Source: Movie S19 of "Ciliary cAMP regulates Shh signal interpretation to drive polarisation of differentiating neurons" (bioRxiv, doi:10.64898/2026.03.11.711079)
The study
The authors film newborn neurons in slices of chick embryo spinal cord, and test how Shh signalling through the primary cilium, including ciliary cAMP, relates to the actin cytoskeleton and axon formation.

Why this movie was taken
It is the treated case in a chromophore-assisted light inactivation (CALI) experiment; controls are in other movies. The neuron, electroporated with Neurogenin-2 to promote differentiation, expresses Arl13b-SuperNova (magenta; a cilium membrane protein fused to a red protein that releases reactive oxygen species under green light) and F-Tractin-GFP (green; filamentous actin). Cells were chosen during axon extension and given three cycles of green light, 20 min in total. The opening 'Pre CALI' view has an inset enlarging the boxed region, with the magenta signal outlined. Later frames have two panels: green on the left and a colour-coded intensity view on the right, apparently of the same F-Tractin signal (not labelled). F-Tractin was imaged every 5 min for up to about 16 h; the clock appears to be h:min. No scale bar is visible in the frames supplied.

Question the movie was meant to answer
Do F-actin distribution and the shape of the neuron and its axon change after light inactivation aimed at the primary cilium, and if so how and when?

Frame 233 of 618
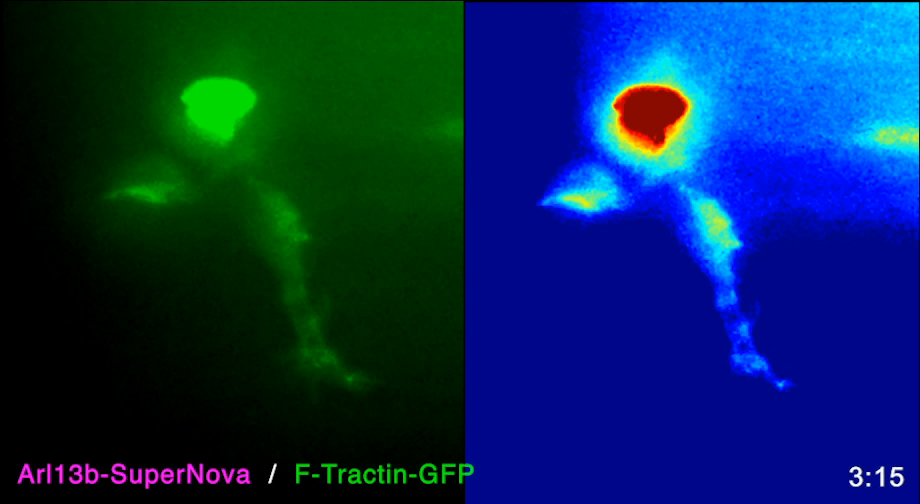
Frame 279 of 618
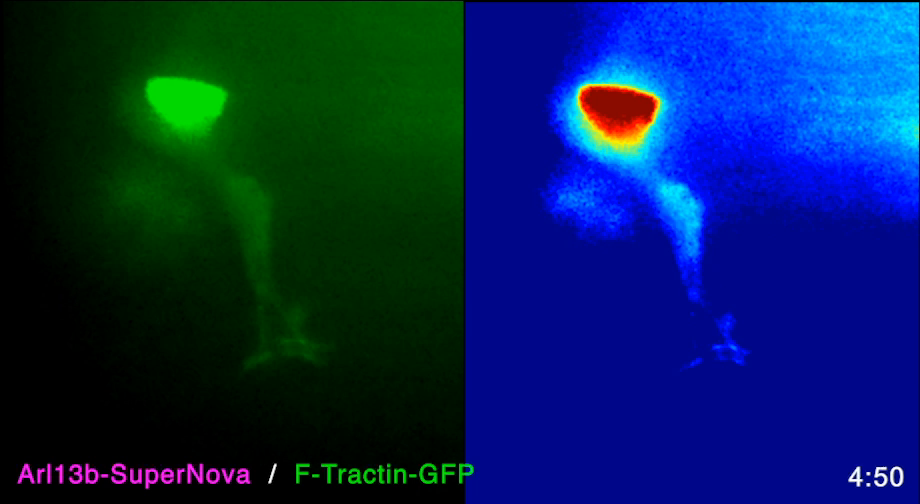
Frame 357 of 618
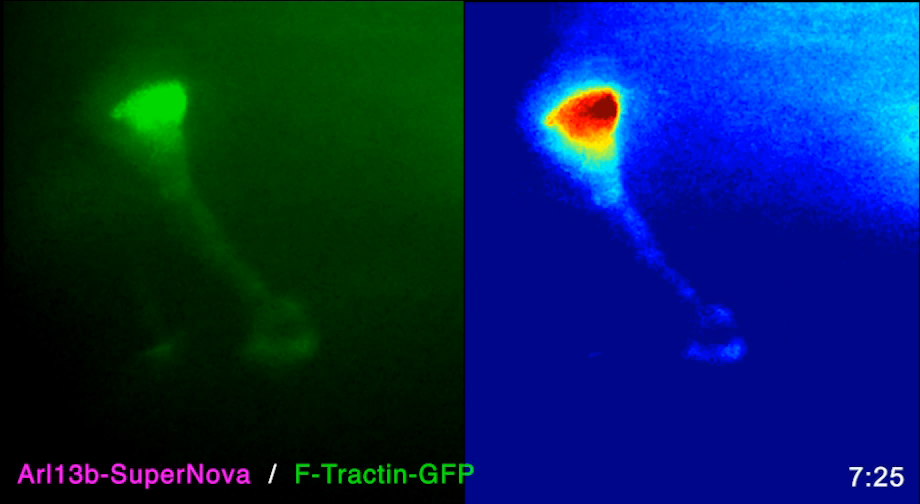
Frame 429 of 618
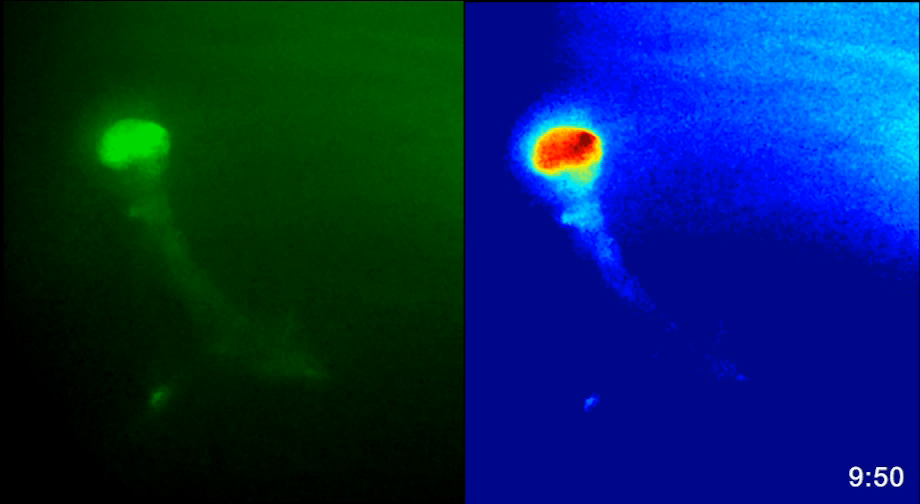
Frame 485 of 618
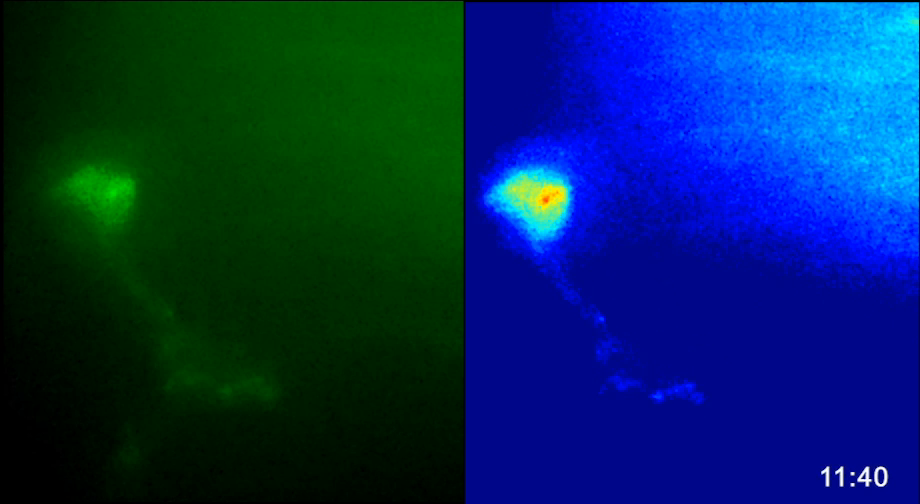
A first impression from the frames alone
The growth cone repeatedly builds bright F-actin fans, bands and spots for about seven hours without lasting advance. Seen: F-Tractin builds at the tip around 3:30-4:50, 5:30-6:05, 7:50, 8:30-9:00 and 10:45, then fades each time, while tip-to-soma distance stays nearly constant. Known: growth cone advance also needs adhesion and microtubule entry as well as polymerisation. Inference: disturbing ciliary proteins may leave actin assembly intact but uncouple it from anchoring or microtubule invasion, so the neuron stalls well before it shortens. The bursts may recur at roughly hourly intervals, but there are too few to call this a rhythm.

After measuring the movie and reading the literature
Stalled axon tip keeps making actin bursts
After light inactivation aimed at its cilium, one chick neuron stopped lengthening while its axon tip kept flaring with actin for hours, but control neurons can pause with equally active tips, so a role for the cilium in this is not shown.

What cannot be tested comes first. Only one CALI neuron is supplied, and it carries no membrane, adhesion or microtubule marker. The one comparison that could be run, tip versus shaft actin in controls, came out mostly against a cilium-specific reading.

In Movie S19 the cilium of a newborn chick spinal neuron is targeted by CALI and F-actin followed for 16 h. The reader's observation is there. Tip F-Tractin repeatedly rises and fades, with seven peaks from 5:05 to 10:45, as arcs, bands and spots. Tip-to-soma distance stays at 280-291 px from 5 to 11 h. Two corrections: the stall follows a partial retraction (349 to 275 px, 1:30-4:30), and there is no rhythm (p=0.31). The first burst cluster coincides with a small transient lengthening, but brightness has no demonstrable relation to length change.

The bursts do not follow background, shaft or a neighbouring fragment, so global focus is an unlikely main cause. Folding or thickness changes remain possible.

Shaft actin falls to 0.21-0.23 of its early level, while the tip stays at 0.49-0.85 until about 9:15 and then fades; shortening follows near 11 h. Shaft loss before collapse is the paper's result (9/12 cells). Continued tip activity is not mentioned, and Figures 4C'' and S4C'' jump from 5:05 to 15:35.

Is this special to CALI? Two of five control movies opened also show bright tips without net advance: S22, luciferase RNAi, for about five hours, and S17, unirradiated, for about 2.6 h before growing again. Two of three controls measured also show the tip-to-shaft ratio rising (S17 to 3.6, S22 to 3.8, S19 to 4.4); S18 does not. What sets S19 apart is persistence: its shaft stays dim for five hours and growth never resumes, whereas the S22 shaft recovers to 0.80, with accumulations marked at 8:45 in Figure 5A. That is one cell against few, with rough tracking and saturated displays.

Stalled but highly dynamic growth cones are known in chick commissural axons (PMC8248161), and stalled axons after Arl13b knockdown in the group's earlier work (PMC7252506). I call this a new case of a known kind, most likely ordinary pausing behaviour. Uncoupling from adhesion or microtubules is inference only. The useful next test is tip and shaft actin in the authors' 12 CALI cells against controls filmed equally long, with a membrane marker.

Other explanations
1. Ciliary disruption leaves polymerisation intact but uncouples it from adhesion or microtubule entry (reader's idea), about 0.1. FOR: no later net advance; brightness and length change not demonstrably coupled. AGAINST: controls pause with bright tips too. Needed and not runnable: EB3/adhesion imaging, more CALI cells. Earlier work saw EB3 comets still leave the ciliary base after CALI; this does not test growth-cone entry.
2. CALI selectively removes shaft actin patches and spares tip actin, about 0.1. FOR: lasting shaft loss (0.22-0.23 from 6 to 11 h) while the tip returns to 0.85 at 8-9.25 h. AGAINST: the comparison test found similar ratios in 2 of 3 controls, so only persistence differs, in one cell.
3. Focus, thickness or folding as main cause, about 0.1. FOR: no membrane marker; in S15 tip F-Tractin and membrane GPI correlate weakly (rho=0.28, p=0.15), which settles nothing; shaft width rises slightly. AGAINST: bands and spots change within 5-min steps while shaft and fragment do not follow.
4. Local obstacle, slice edge or failing health as reason for the stall, not exclusive of the above; not testable.
5. ROS from Arl13b-SuperNova outside the cilium: S18 (light, no SuperNova) does not control for this. The 2020 paper's off-cilium laser control (5/6 normal) argues against it there, not in this movie.

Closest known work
Nearest: PMC8248161 (opened, passages): chick dI1 axons stall at the floor-plate exit after Fzd3 silencing while 'the growth cones remained highly dynamic', with transient retraction and re-extension; wild-type growth is pulsed. Same: stalled but active growth cone in chick spinal cord. Differs: membrane marker, other gene. What is left as new: F-actin seen in such a tip, in one CALI neuron.
PMC7252506 (opened, passages): same Arl13b-SuperNova CALI; about 3 h extension then collapse (10/14); Arl13b RNAi subset partially collapsed and stalled (5/41). No F-actin in the passages read.
PMC5741660 (opened, passages): actin waves (2-3 per hour) do not boost neurite outgrowth; waves travel from the base in cultured hippocampal neurons.
PMC3907036 (opened, passages): XMAP215 knockdown, myosin II-dependent retraction, transient microtubule-actin decoupling; a model, not a match.
PMC5812996 (opened, passages): NGF withdrawal gives early growth-cone collapse plus shaft F-actin loss; after transection collapsed tips retain F-actin.
PMC4529215 (abstract only): Wnt3a pauses and enlarges growth cones, inducing F-actin.

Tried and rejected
Hourly rhythm: unsupported (p=0.31). Tip/shaft dissociation as CALI-specific: I proposed it, tested it in three controls and narrowed it, because S17 and S22 show comparable ratios. Bursts driving transient advance: p=0.10 and 0.82. Global focus or illumination as main cause: not supported, but slight shaft widening noted. Repeated frames: encoding only. First tracker lost the tip in S17/S18; discarded and redone, S18 unreliable after about 7 h. S22: the two trackers differ late and can sit short of the outermost tip, and the display saturates. S17/S18 values come from inverted jet colours. Hence between-movie comparisons are qualitative. S15 membrane test was too weak to decide.

